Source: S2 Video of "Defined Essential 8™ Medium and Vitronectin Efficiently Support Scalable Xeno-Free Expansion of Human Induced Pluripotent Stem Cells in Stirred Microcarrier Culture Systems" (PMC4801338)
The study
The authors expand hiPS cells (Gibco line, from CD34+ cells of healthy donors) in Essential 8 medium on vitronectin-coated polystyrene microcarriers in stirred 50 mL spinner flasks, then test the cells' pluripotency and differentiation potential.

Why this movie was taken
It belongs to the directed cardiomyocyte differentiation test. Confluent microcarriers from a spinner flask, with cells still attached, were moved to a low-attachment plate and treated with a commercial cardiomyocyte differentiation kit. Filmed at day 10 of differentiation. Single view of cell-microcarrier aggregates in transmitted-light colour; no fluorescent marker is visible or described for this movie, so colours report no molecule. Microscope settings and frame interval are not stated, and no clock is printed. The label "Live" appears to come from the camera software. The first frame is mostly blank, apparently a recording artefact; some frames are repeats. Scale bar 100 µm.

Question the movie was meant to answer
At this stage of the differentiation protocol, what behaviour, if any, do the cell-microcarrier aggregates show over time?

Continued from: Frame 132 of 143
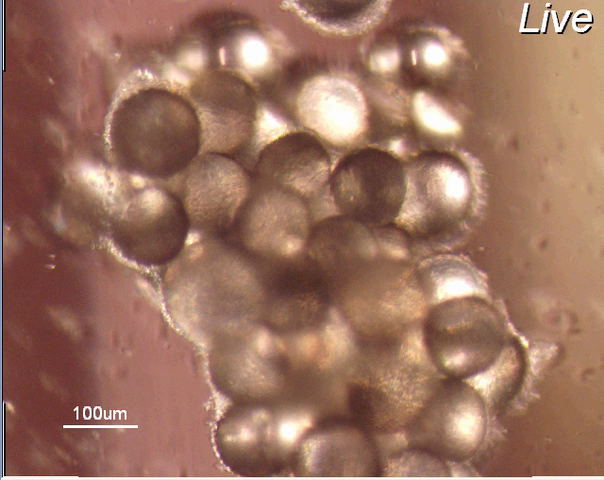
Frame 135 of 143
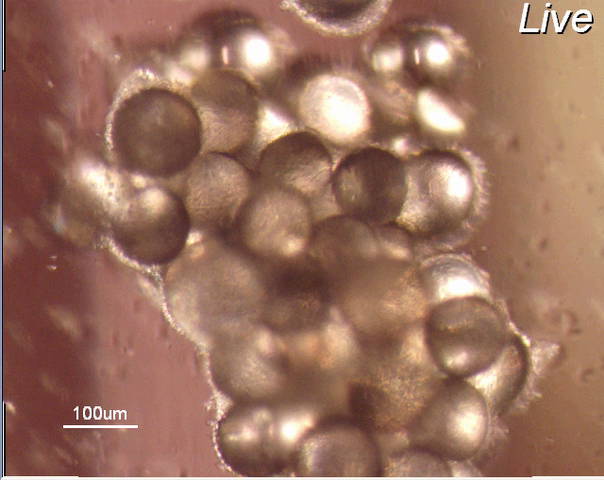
The tissue relaxes from its eighth contraction after a brief hold. One frame after the pull, the beads have barely moved. Two frames later they have swung back from the flank with the continuous cell sheet, by about 4-6 µm for the large bright bead and the upper far-side beads, about 2-3 µm for the lower beads and about 2 µm next to the sheet. The separate bead stays nearly still. The beads have recovered almost 90% of their pull; a small tail of recoil may remain.

The seventh beat also showed a hold in a fresh view, and here too the view one frame after the pull is a new one and not a repeat, so brief sustained tension is probably part of the contraction: calcium may stay high enough to keep cross-bridges engaged before its removal lets the stretched cell bridges spring back. The peaks of the fourth and fifth beats were caught in one view only, so how long the hold lasts in each beat cannot be compared. Prompt recovery along the same path again favours repeated active shortening with elastic return, without identifying the contracting cells.

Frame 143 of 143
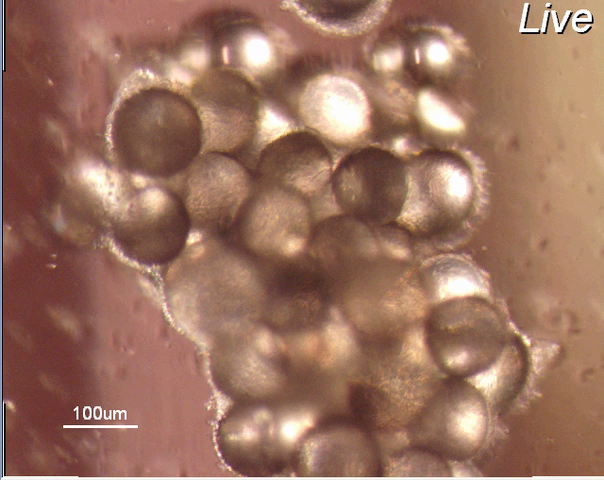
The tissue rests to the end of the recording, with its eighth recoil essentially complete. The beads move less than a micrometre, so the recoil tail I thought might remain is small. The separate bead stays still. About 11 frames have passed since the eighth pull, less than any earlier gap, so this quiet says nothing about slowing. If these are immature cardiomyocytes, they are probably in diastole.

Across the movie, the aggregate made eight reversible pulls of similar size along one path. It returned each time to nearly the same spacing, although the whole aggregate crept about 1-3.5 µm away from the separate bead, mostly over the first few beats, so it was not perfectly anchored. That best fits spontaneous, nearly regular beating: coupled cells shorten and pull the rigid beads through their adhesions, then the stretched bridges spring back. It implies functional contractile cells at day 10 in at least part of this tissue. The motion does not show what fraction of cells contract, where the force arises, the true beat rate, or cardiac identity, which would need sarcomere markers or calcium recording.

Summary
Human iPS-derived cells bind rigid polystyrene beads into one tissue, probably through integrins on vitronectin and through cell-cell adhesions. The beads cannot shorten, so changes in their spacing report forces from the living bridges between them.

The aggregate pulled eight times, near frames 8, 22, 39, 57, 75, 93, 113 and 132. Each time, the upper beads opposite the continuous cell sheet moved roughly 4-6.5 µm toward that sheet, the lower beads about 2.5-3 µm and the beads nearest the sheet about 2 µm. The separate bead stayed nearly still. Recoil followed within a few frames, with a small slow tail after some beats, and the tissue ended at rest by frame 143.

Pull size stayed similar, apart from a slightly smaller fourth pull that was seen in only one view near its peak. Spacing recovered after each beat, so active shortening probably stretches elastic bridges that then spring back. The aggregate as a whole crept 1-3.5 µm away from the separate bead, mostly early. Gaps between beats were about 14-20 frames, nearly regular and slightly longer late in the movie. If the cells are cardiomyocytes, pacemaker-like depolarisation and calcium-triggered actomyosin probably drive the cycle. No frame interval is given, so these gaps yield no beat rate.

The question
At day 10, this aggregate beats: it contracts and relaxes repeatedly, apparently spontaneously and with a nearly regular rhythm. Pulls and recoils at frames 8-9, 22-25, 39-42, 55-60, 73-78, 93-97, 113-117 and 132-135 show this. The contrast between relaxed frames 72 and 143 and contracted frame 75 shows the change in bead spacing. Stage drift is unlikely because displacement is unequal and the separate bead stays put, and passing fluid is unlikely to repeat one path eight times. In another hiPS study on microcarriers, beating aggregates likewise appeared during cardiac differentiation, on day 11 of a process that included expansion [PMC7076930].

The movie answers the behavioural question clearly for this aggregate. It answers only partly whether differentiation worked: cardiac identity, the contractile fraction, beat rate and how many aggregates beat remain unknown.

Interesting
1. The whole visible aggregate moves toward one flank, most at its upper far side and less in the lower beads, near the sheet and in the blurred interior; no part clearly moves the other way. Contractile cells may be spread through a tissue that is tethered near the sheet or beyond the view, or one patch may drag passive neighbours. The gradient is clear; its cause is unknown. Calcium imaging, then troponin T and α-actinin staining of the same aggregate, would separate contractile from passive regions; freeing the aggregate would test the tether.

2. The gaps between beats lengthen from about 14 to about 19-20 frames. Pacemaker-like cells may be slowing, perhaps from cooling on the microscope, or the recording may have sampled unevenly. Confidence is low to moderate, because frames repeat. Timestamped voltage and calcium imaging at controlled temperature would test it.

3. At least the last two beats hold at their peak before a quick recoil, and some beats leave a small slow tail. Sustained and slowly cleared calcium could cause this; hiPSC-derived cardiomyocytes clear calcium slowly [PMC4586503]. Viscoelastic bridges and medium drag could also contribute. Confidence is low to moderate. High-speed calcium and motion recording, with SERCA inhibition and passive stretch-release of the tissue, could separate them.

